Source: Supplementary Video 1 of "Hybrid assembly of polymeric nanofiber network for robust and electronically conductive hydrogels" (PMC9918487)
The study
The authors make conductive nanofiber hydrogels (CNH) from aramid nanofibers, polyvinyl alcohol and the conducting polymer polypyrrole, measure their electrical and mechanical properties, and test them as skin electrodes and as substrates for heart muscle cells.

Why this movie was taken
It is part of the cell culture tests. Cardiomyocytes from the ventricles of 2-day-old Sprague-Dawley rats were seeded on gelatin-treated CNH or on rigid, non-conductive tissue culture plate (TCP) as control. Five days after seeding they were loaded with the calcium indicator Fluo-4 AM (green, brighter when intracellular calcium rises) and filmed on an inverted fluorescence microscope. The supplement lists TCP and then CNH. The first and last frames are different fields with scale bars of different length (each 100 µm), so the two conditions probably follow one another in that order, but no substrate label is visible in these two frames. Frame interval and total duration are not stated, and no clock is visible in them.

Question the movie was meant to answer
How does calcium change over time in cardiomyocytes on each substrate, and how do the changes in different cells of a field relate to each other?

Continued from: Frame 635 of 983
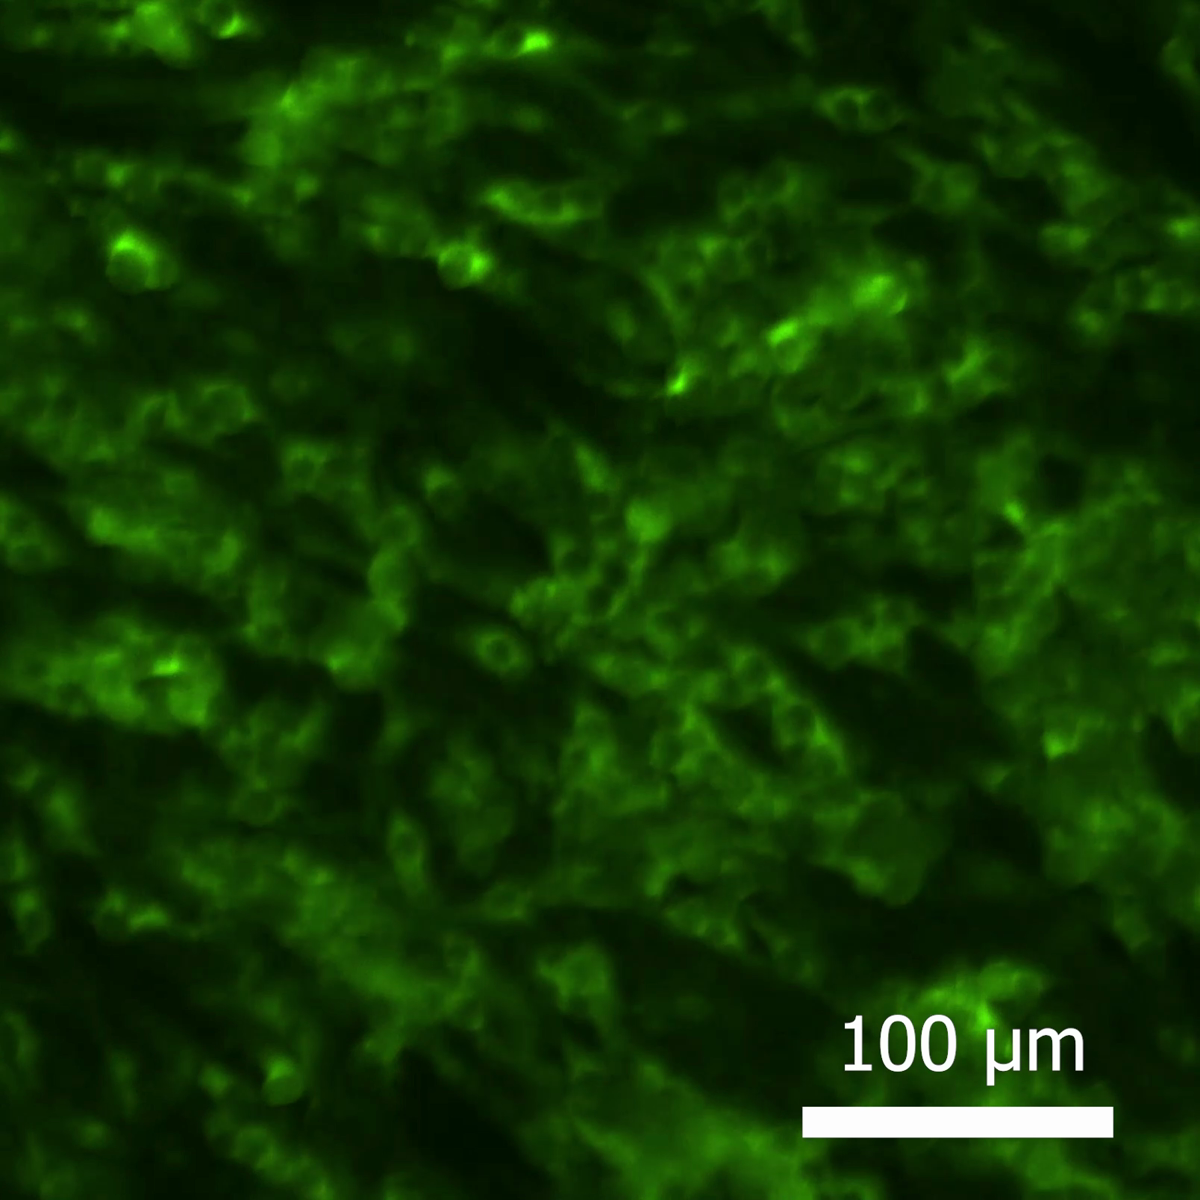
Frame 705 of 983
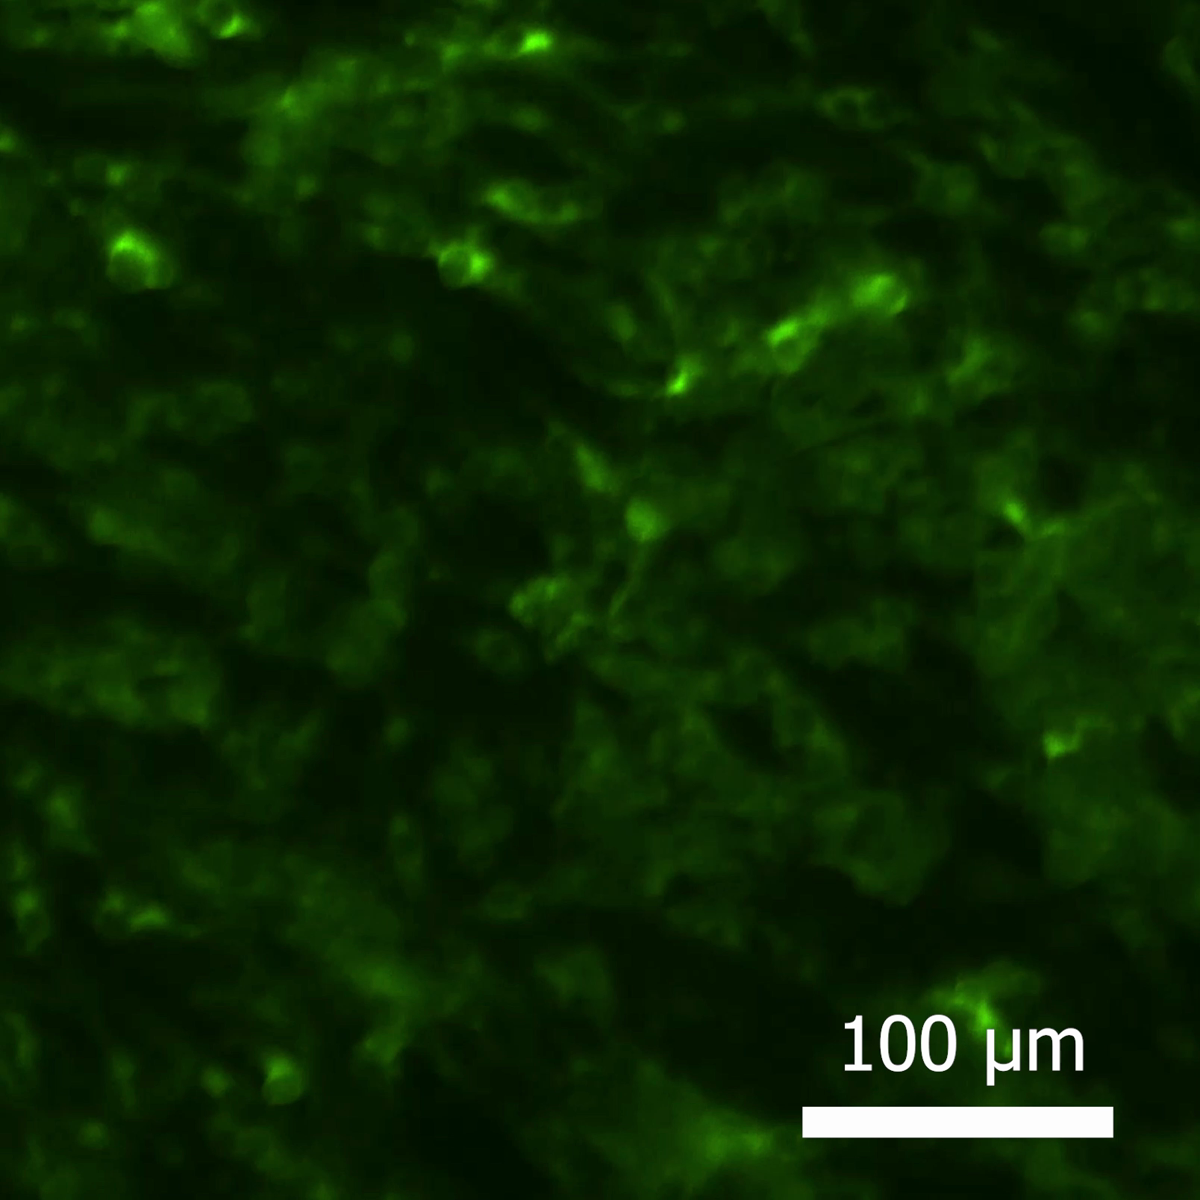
The myocytes on the gel complete a third shared calcium transient, rest, and begin a fourth from one side. Fluo-4 falls steeply in clusters and strands until about frame 658, then more slowly to a dim baseline that holds through frame 693, again consistent with SERCA and the sodium-calcium exchanger restoring resting calcium. By frame 705 the broad, flat cluster and cells near it have visibly brightened, by about a third of a full beat, while the opposite side is still at rest and the persistently bright rounded cells hardly change. Early calcium release in a leading region explains this better than a change in illumination.

It is the same side that led the previous two beats, so excitation probably starts there, or enters from beyond the field on that side, and spreads through gap junctions. This upstroke follows the third by about 73 frames, matching the previous interval. That makes a steady rhythm more convincing, set by pacemaker-like cells or external pacing. The ring-shaped cell in the dark gap dims with the rest, supporting its coupling.

During the early decay many rings turn into blurred spots, probably as contracting tissue moves through focus. No cluster visibly fires between beats.

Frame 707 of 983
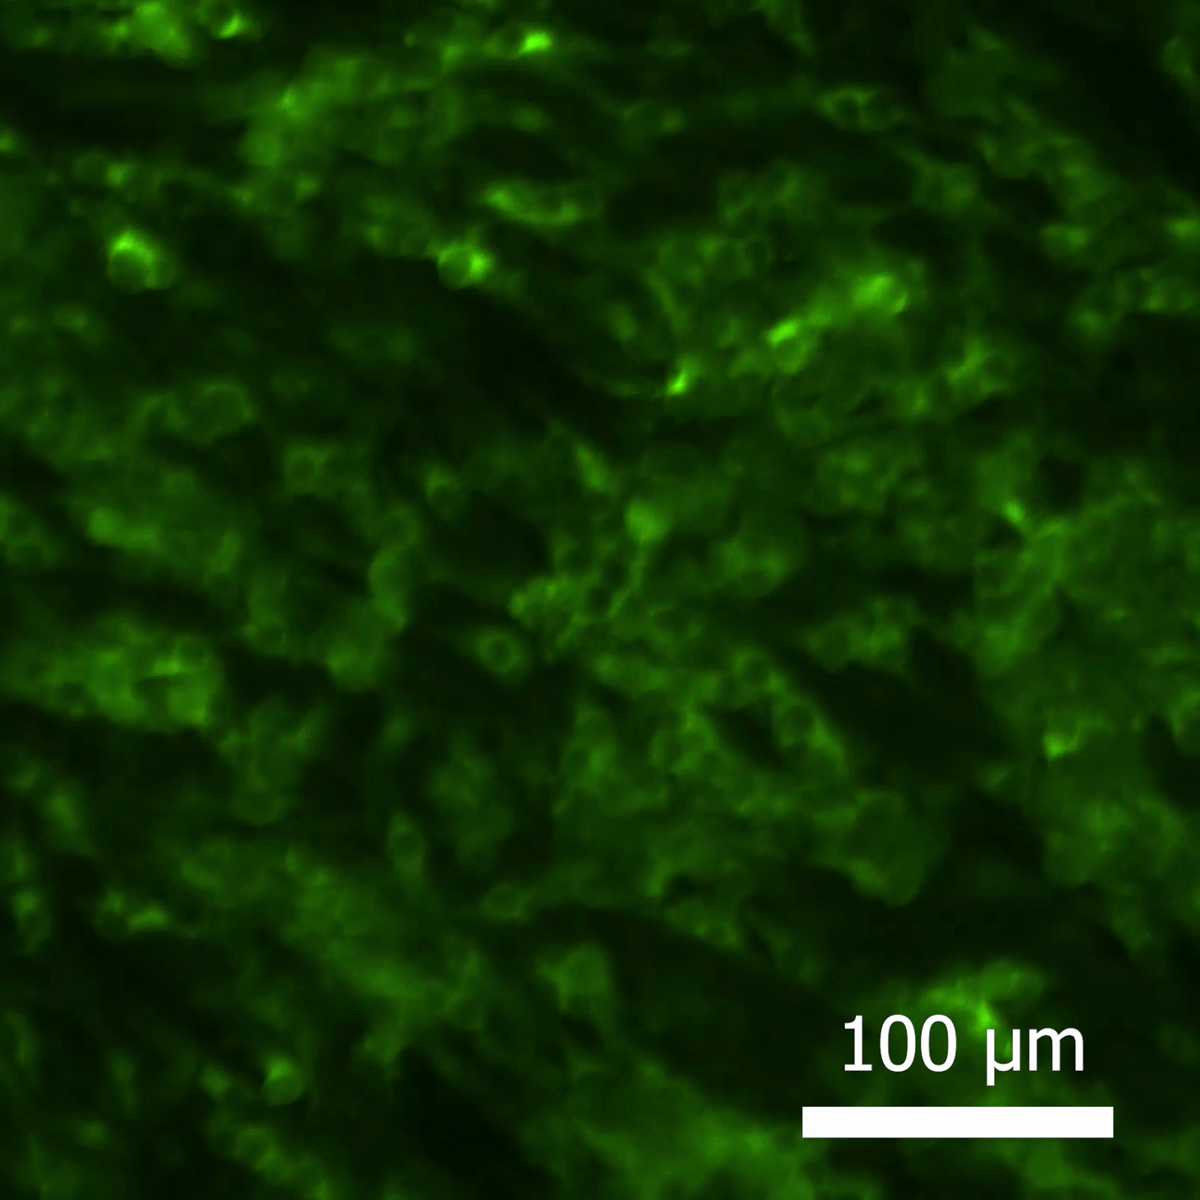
The myocytes on the gel complete the upstroke of a fourth shared calcium transient, as the region that brightened at frame 705 is now followed by the rest of the field. Within two frames, Fluo-4 rises strongly in clusters and strands on both sides: to about 80% of the full beat around the broad, flat cluster and about 60% on the opposite side, which was still at rest. This is expected when excitation spreads from cell to cell and L-type calcium entry triggers reticulum release in each in turn. Upstrokes near frames 559, 632 and 706 now give two matching intervals of about 74 frames, so the beat is steady over this stretch, although pacemaker-like cells and external pacing would keep time alike.

The ring-shaped cell in the dark gap and a small spindle-shaped cell nearby rise with the larger clusters, so even sparsely connected cells follow the rhythm, probably through thin contacts. The brightest rounded cells hardly change. Many rings sharpen around dim centres, probably calcium-filled cytoplasm around nuclei, with little displacement yet; that fits calcium rising before visible shortening.

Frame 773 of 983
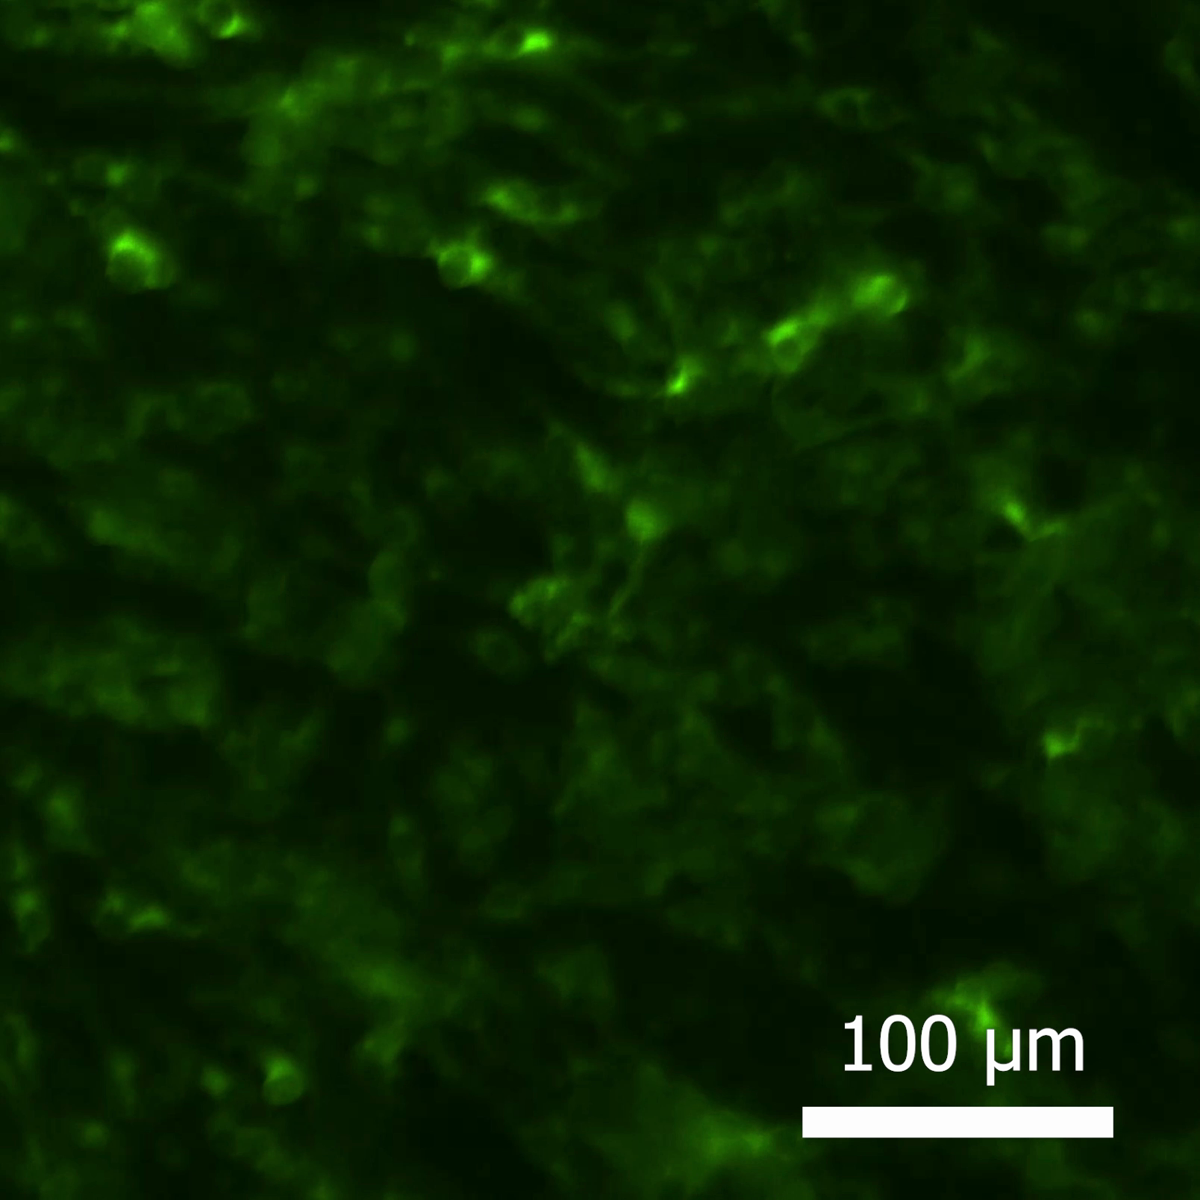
The myocytes on the gel complete their fourth shared transient: they contract, clear their calcium and return to rest. Fluo-4 is still high across the clusters at frame 718, has fallen steeply by 729 and approaches a dim baseline by about 740 to 751. The steep fall again takes roughly 25 frames from the upstroke, so SERCA and the sodium-calcium exchanger are probably clearing each beat at a similar rate.

At 718, while calcium is still high, many rings beside the central gap have become blurred spots. They are less distinct by 740, and the gap's outline returns close to its earlier shape, which fits shortening followed by relaxation as calcium leaves troponin, though not a direct measure of force.

The ring-shaped cell in the dark gap dims with the rest, and no cluster visibly fires alone. Slight brightening at 773 is too weak to call a fifth onset; the 73-frame rhythm predicts one near 778.

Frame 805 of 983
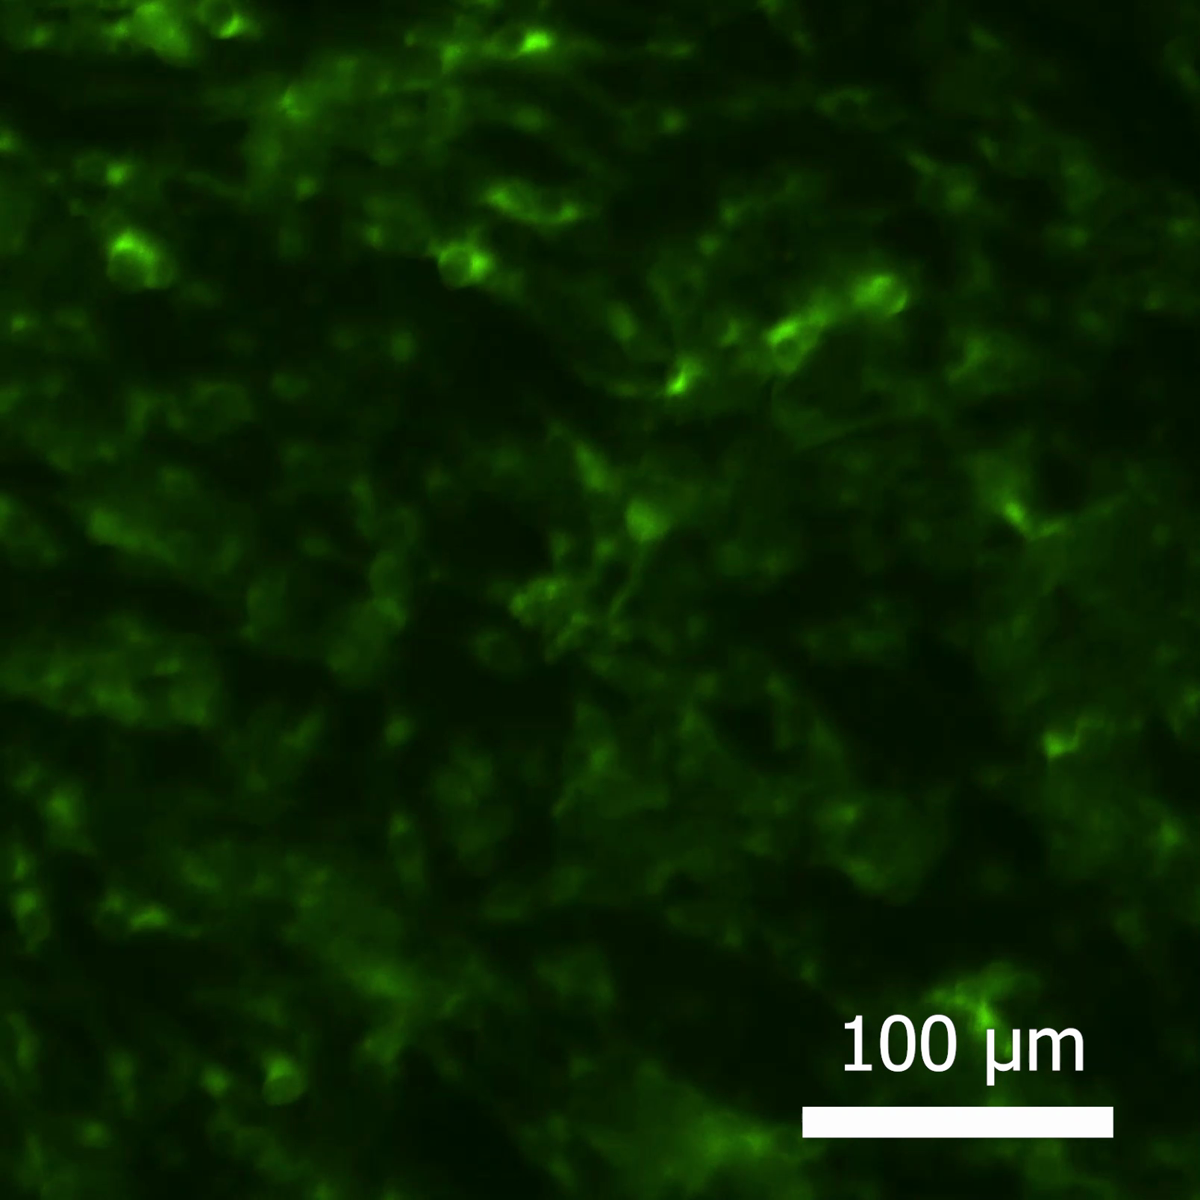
The myocytes on the gel fire a fifth shared calcium transient, contract and clear most of the calcium, a little sooner than the frame predicted. Fluo-4 is already rising at frame 775, again first around the broad, flat cluster, where the rise is half complete while the opposite side has completed about a fifth. All clusters and strands are high by 778. The interval is about 69 frames, slightly shorter than the two of about 74 before it, so the pacemaker-like source is steady but not exact. The same side has now led every upstroke seen, as expected if one source drives the field.

Calcium leads the movement again: rings beside the central gap are still distinct at 778, then become blurred spots by 784 while Fluo-4 remains high, and are most changed near 787, as calcium is already falling. The signal falls through 789 and 794 and is near baseline by 805. Some spots beside the gap persist there, instead of the smooth resting texture at 773, so mechanical relaxation probably lags calcium removal, as expected if cross-bridges and stretched tissue take time to recover.

The cell with the thin process dims by about a fifth, and no cluster visibly drops out.

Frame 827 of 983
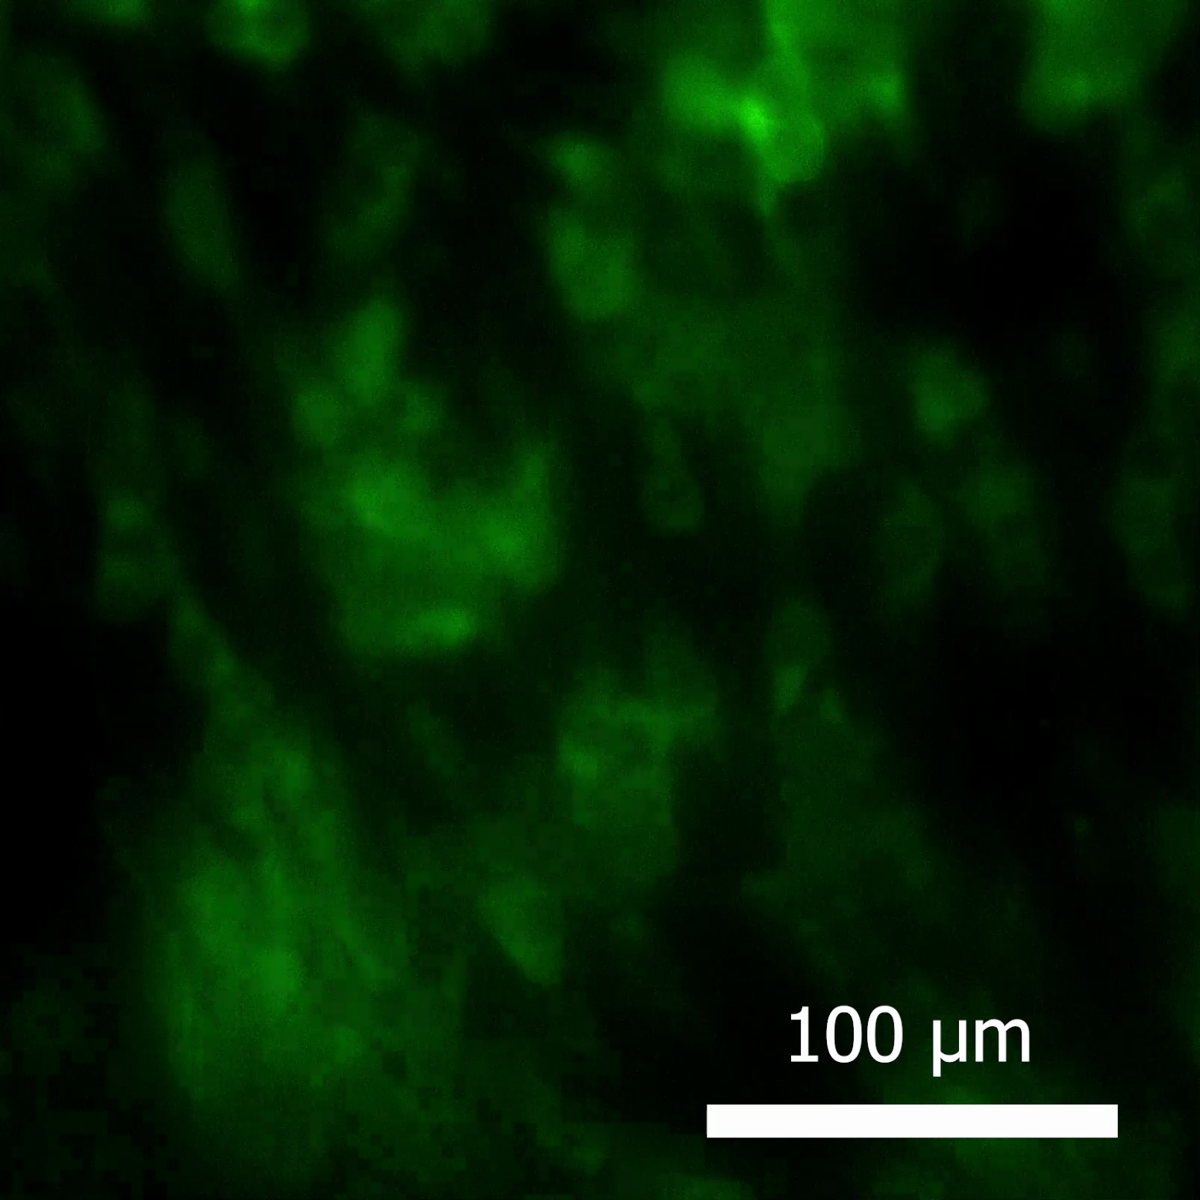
The myocytes now in view belong to a new culture field, probably a second one on the conductive gel because the CNH caption came before it and no new caption is visible. The change from frame 805 is therefore a cut, and the fifth beat's late relaxation cannot be followed further.

At this higher magnification, the cells form thick islands tens of micrometres across, including a compact clump and a bundle of elongated, roughly parallel cells, separated by dark gaps. Such islands test coupling well: if they flash together, thin or out-of-focus contacts probably carry current between them, though external pacing could do the same.

From frame 809 to 827, Fluo-4 creeps upward in the clump, the bundle and the smaller islands, by about a fifth in the clump and a third in the bundle, mostly in the last few frames. The brightest patch at the field's edge rises only about 3%, so a change of illumination is unlikely. No abrupt upstroke occurs, so these cells are probably between beats, with slow calcium entry or reticulum leak raising resting calcium as a pacemaker-like source nears threshold. Eighteen frames without a beat are far fewer than the earlier interval of about 73 and do not suggest that this culture is silent.

